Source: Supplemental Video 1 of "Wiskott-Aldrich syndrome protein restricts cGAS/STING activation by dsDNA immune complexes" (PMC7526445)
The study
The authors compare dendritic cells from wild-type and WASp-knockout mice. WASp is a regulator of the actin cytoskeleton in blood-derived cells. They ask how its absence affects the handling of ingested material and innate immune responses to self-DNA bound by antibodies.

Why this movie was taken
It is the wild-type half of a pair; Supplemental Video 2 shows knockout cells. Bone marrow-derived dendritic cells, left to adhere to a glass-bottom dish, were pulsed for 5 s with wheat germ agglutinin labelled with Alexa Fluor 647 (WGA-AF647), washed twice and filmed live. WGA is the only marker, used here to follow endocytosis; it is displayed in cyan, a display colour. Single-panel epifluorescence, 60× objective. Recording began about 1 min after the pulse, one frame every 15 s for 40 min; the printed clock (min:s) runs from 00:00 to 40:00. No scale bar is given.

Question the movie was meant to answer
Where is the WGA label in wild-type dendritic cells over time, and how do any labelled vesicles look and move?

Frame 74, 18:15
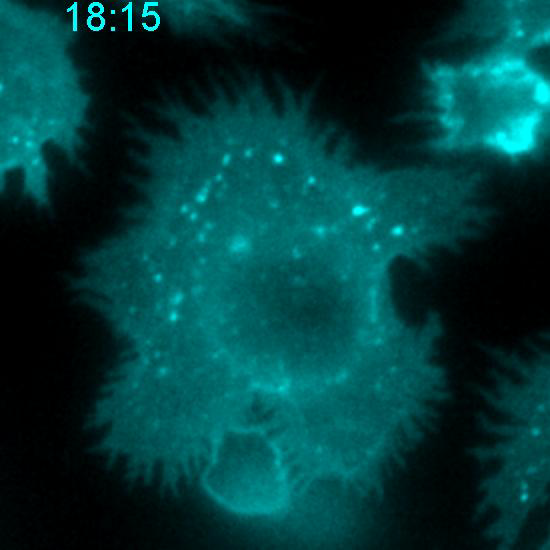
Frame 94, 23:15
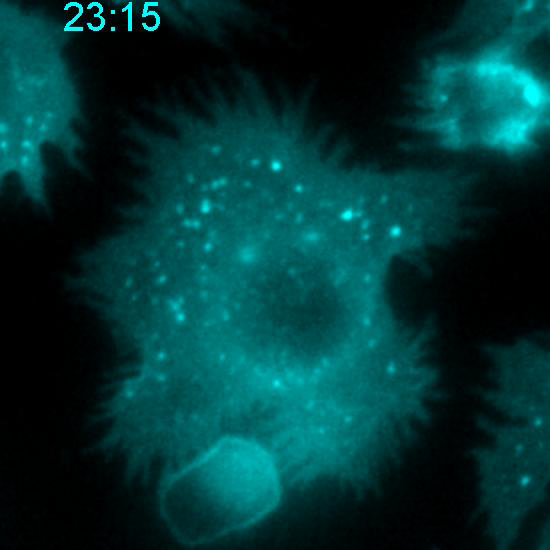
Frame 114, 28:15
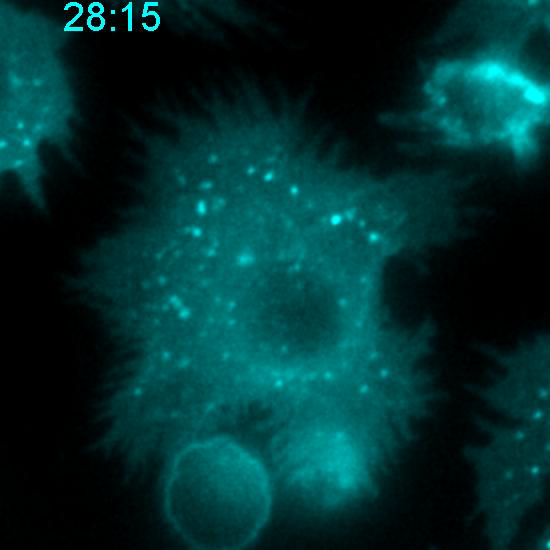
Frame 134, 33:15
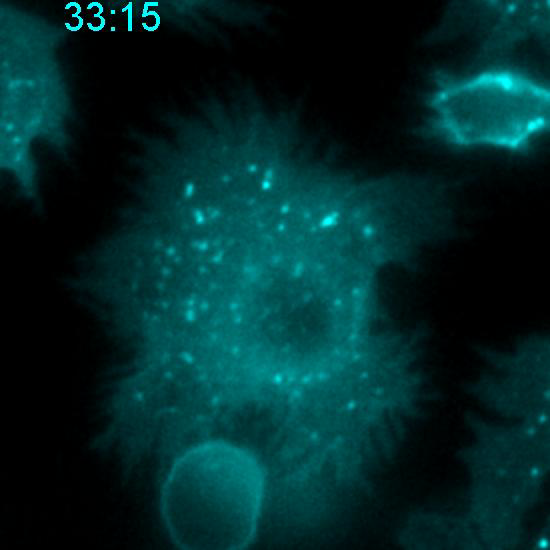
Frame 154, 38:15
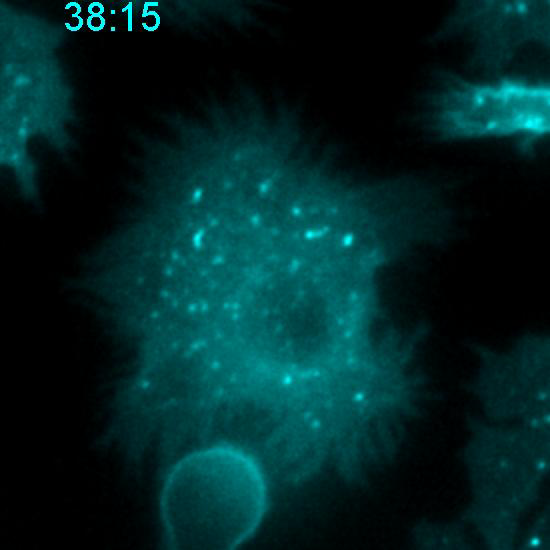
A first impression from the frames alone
A bright WGA focus stays fixed where the two lamellipodia closed around the hole, for over 20 min. Seen: a WGA-rich arc caps the collapsed hole at about 13:00-14:45. It condenses into a bright spot at its right end by about 16:00. A bright spot stays at almost the same place to 40:00 as the start of a short row of puncta, while endosomes in the upper body and side lobe creep inward. The notes treat this row as label reaching perinuclear compartments. Its position suggests another origin: a membrane fold, infolding or anchored endosome left by self-contact of the lobes. Inference: self-contact may leave a long-lived membrane scar or local uptake site. With gaps between displayed frames, one vesicle replacing another cannot be excluded.

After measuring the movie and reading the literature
Closed cell notch rim shrinks to lasting spot
In one immune cell, two spreading lobes closed around a gap and the brightly labelled rim shrank into a small spot that stayed near the nucleus for about 20 minutes; whether the closure caused it is untested, because it happened once.

What could not be tested comes first. This is one event in one cell. There is no surface quencher, depth or second marker, and no second closed notch was seen in the frames viewed of either movie. Cause and surface-or-internal location are therefore open.

What is seen: the central wild-type dendritic cell throws out two lobes between about 2 and 5 min. They meet and enclose a round gap whose edge is bright with WGA. The edge becomes two lobes, an inverted V and, by frame 46, an arc above the collapsed gap. Between frames 50 and 82 the longest feature shortens from 60 to 20 px, leaving a compact spot at its right end. A peak is linked in every frame from 43 to 161, never stepping more than 4.2 px after frame 50, with no saturated pixels. Wholesale replacement by another vesicle is therefore unlikely. The spot is separate for about 20 min.

'Fixed' is relative. The spot creeps 11 px inward over the last 20 min and is 8th steadiest of 38 long-lived puncta; a punctum far from the notch is steadier. Puncta nearer the nucleus tend to move less (rho 0.42). The row is not one relic: at least one punctum arrives from the right.

The comparison with a notch that stays open, on the right of the same cell, cuts both ways. Its bright rim also shortens and gives way to puncta, from 94 to 24 px. So a bright concave edge can be lost without closure. But the five of its ten puncta that could be followed to the end move 15-38 px, with scatter 8.8-11.9 px against 5.1 for the spot, and their individual origin in the rim is not resolved. That region also retracts. Closure may thus matter for one spot staying put.

My preferred account, at about even odds, is that old margin overtaken by new lamella is gathered at the cell-body edge and compacted, then behaves as a slow perinuclear endosome. A lasting fold, or uptake triggered by sealing, share most of the rest. A neighbour disappears beside the spot around frame 139, but its 1.2-fold brightening is matched or beaten by 10 of 37 puncta, so merging is only possible.

The paper uses these videos to contrast vesicle size and motility; Fig. S4C shows this cell without marking the notch. The nearest paper opened, PMC8355319, shows macropinosomes forming from colliding ruffles. What remains new is the fate of one rim, of modest interest. The deciding test is a surface quencher plus an early-endosome marker in several cells with closing and open notches.

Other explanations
1. Persistent surface fold or unsealed infolding left by self-contact (the first reader's scar), about 20%. For: continuous from the closed rim; steadier than the open-notch puncta; dark residual gap just below it to about frame 130. Against: others of the 38 puncta, with no notch nearby, are as steady; no surface test.
2. Uptake triggered by sealing of the lobes (macropinosome or bulk endocytosis), about 20%. For: rim material becomes one vesicle-like spot; ruffle collision is a known route. Against: no lumen resolved; rim bright before contact; condensing takes over 10 min.
3. Unrelated endosome joining and replacing the arc, about 5%. For: 15 s gaps and crowding allow an undetected exchange inside the blob; a neighbour 12 px away in frames 128-135 is lost around 139, so additions are possible. Against: no break in the track, no incoming bright vesicle noticed in frames 46-80.
4. Artefact (focus, glare, scaling), under 5%. For: glare raises background, as at frame 116. Against: no saturation in frames 43-161; spot survives background subtraction.

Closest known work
Nearest: PMC8355319 (opened, passages). Most macrophage macropinosomes form by collision of adjacent ruffles. Same: colliding sheets leave a structure. Differs: ruffles resolved in 3D, vesicles that detach and move independently; no marginal notch and no 20 min focus in the passages read. Left as new: only the fate of one WGA-bright rim in one dendritic cell.
PMC8185649 (opened, passages): WAVE complex enriched at saddle-shaped edges of transcellular holes. Same: something enriched at a closing hole rim. Differs: endothelium, actin regulator, no residue described in the passages read.
PMC11757119 (opened, passages): large plasma membrane invaginations in dendritic cells at virus uptake; different trigger.
PMC5490010 (not opened, abstract): actomyosin cable round transendothelial tunnels.
PMC3753550 (not opened, abstract): retracting protrusions feed tubular endocytosis in fly epithelium; other tissue.

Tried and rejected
- Whole-spot replacement: disfavoured by per-frame tracking.
- Exceptional immobility: not supported, 8th of 38.
- My earlier statement that open-notch puncta are steady: wrong, withdrawn.
- Brightening as proof of merging: withdrawn; 10 of 37 puncta brighten as much or more.
- Second rim-derived punctum: withdrawn, track fails at frame 91.
- Whole row as relic: at least one punctum arrives from the right.
- Saturation: none in 43-161.
- Knockout movie as mobility control: only 6 long tracks, too few (one scatters 4.2 px).
- Box totals did not separate arc from puncta; feature length did.
- Searches for self-contact fusion and seam scars: no direct match in the lists returned.

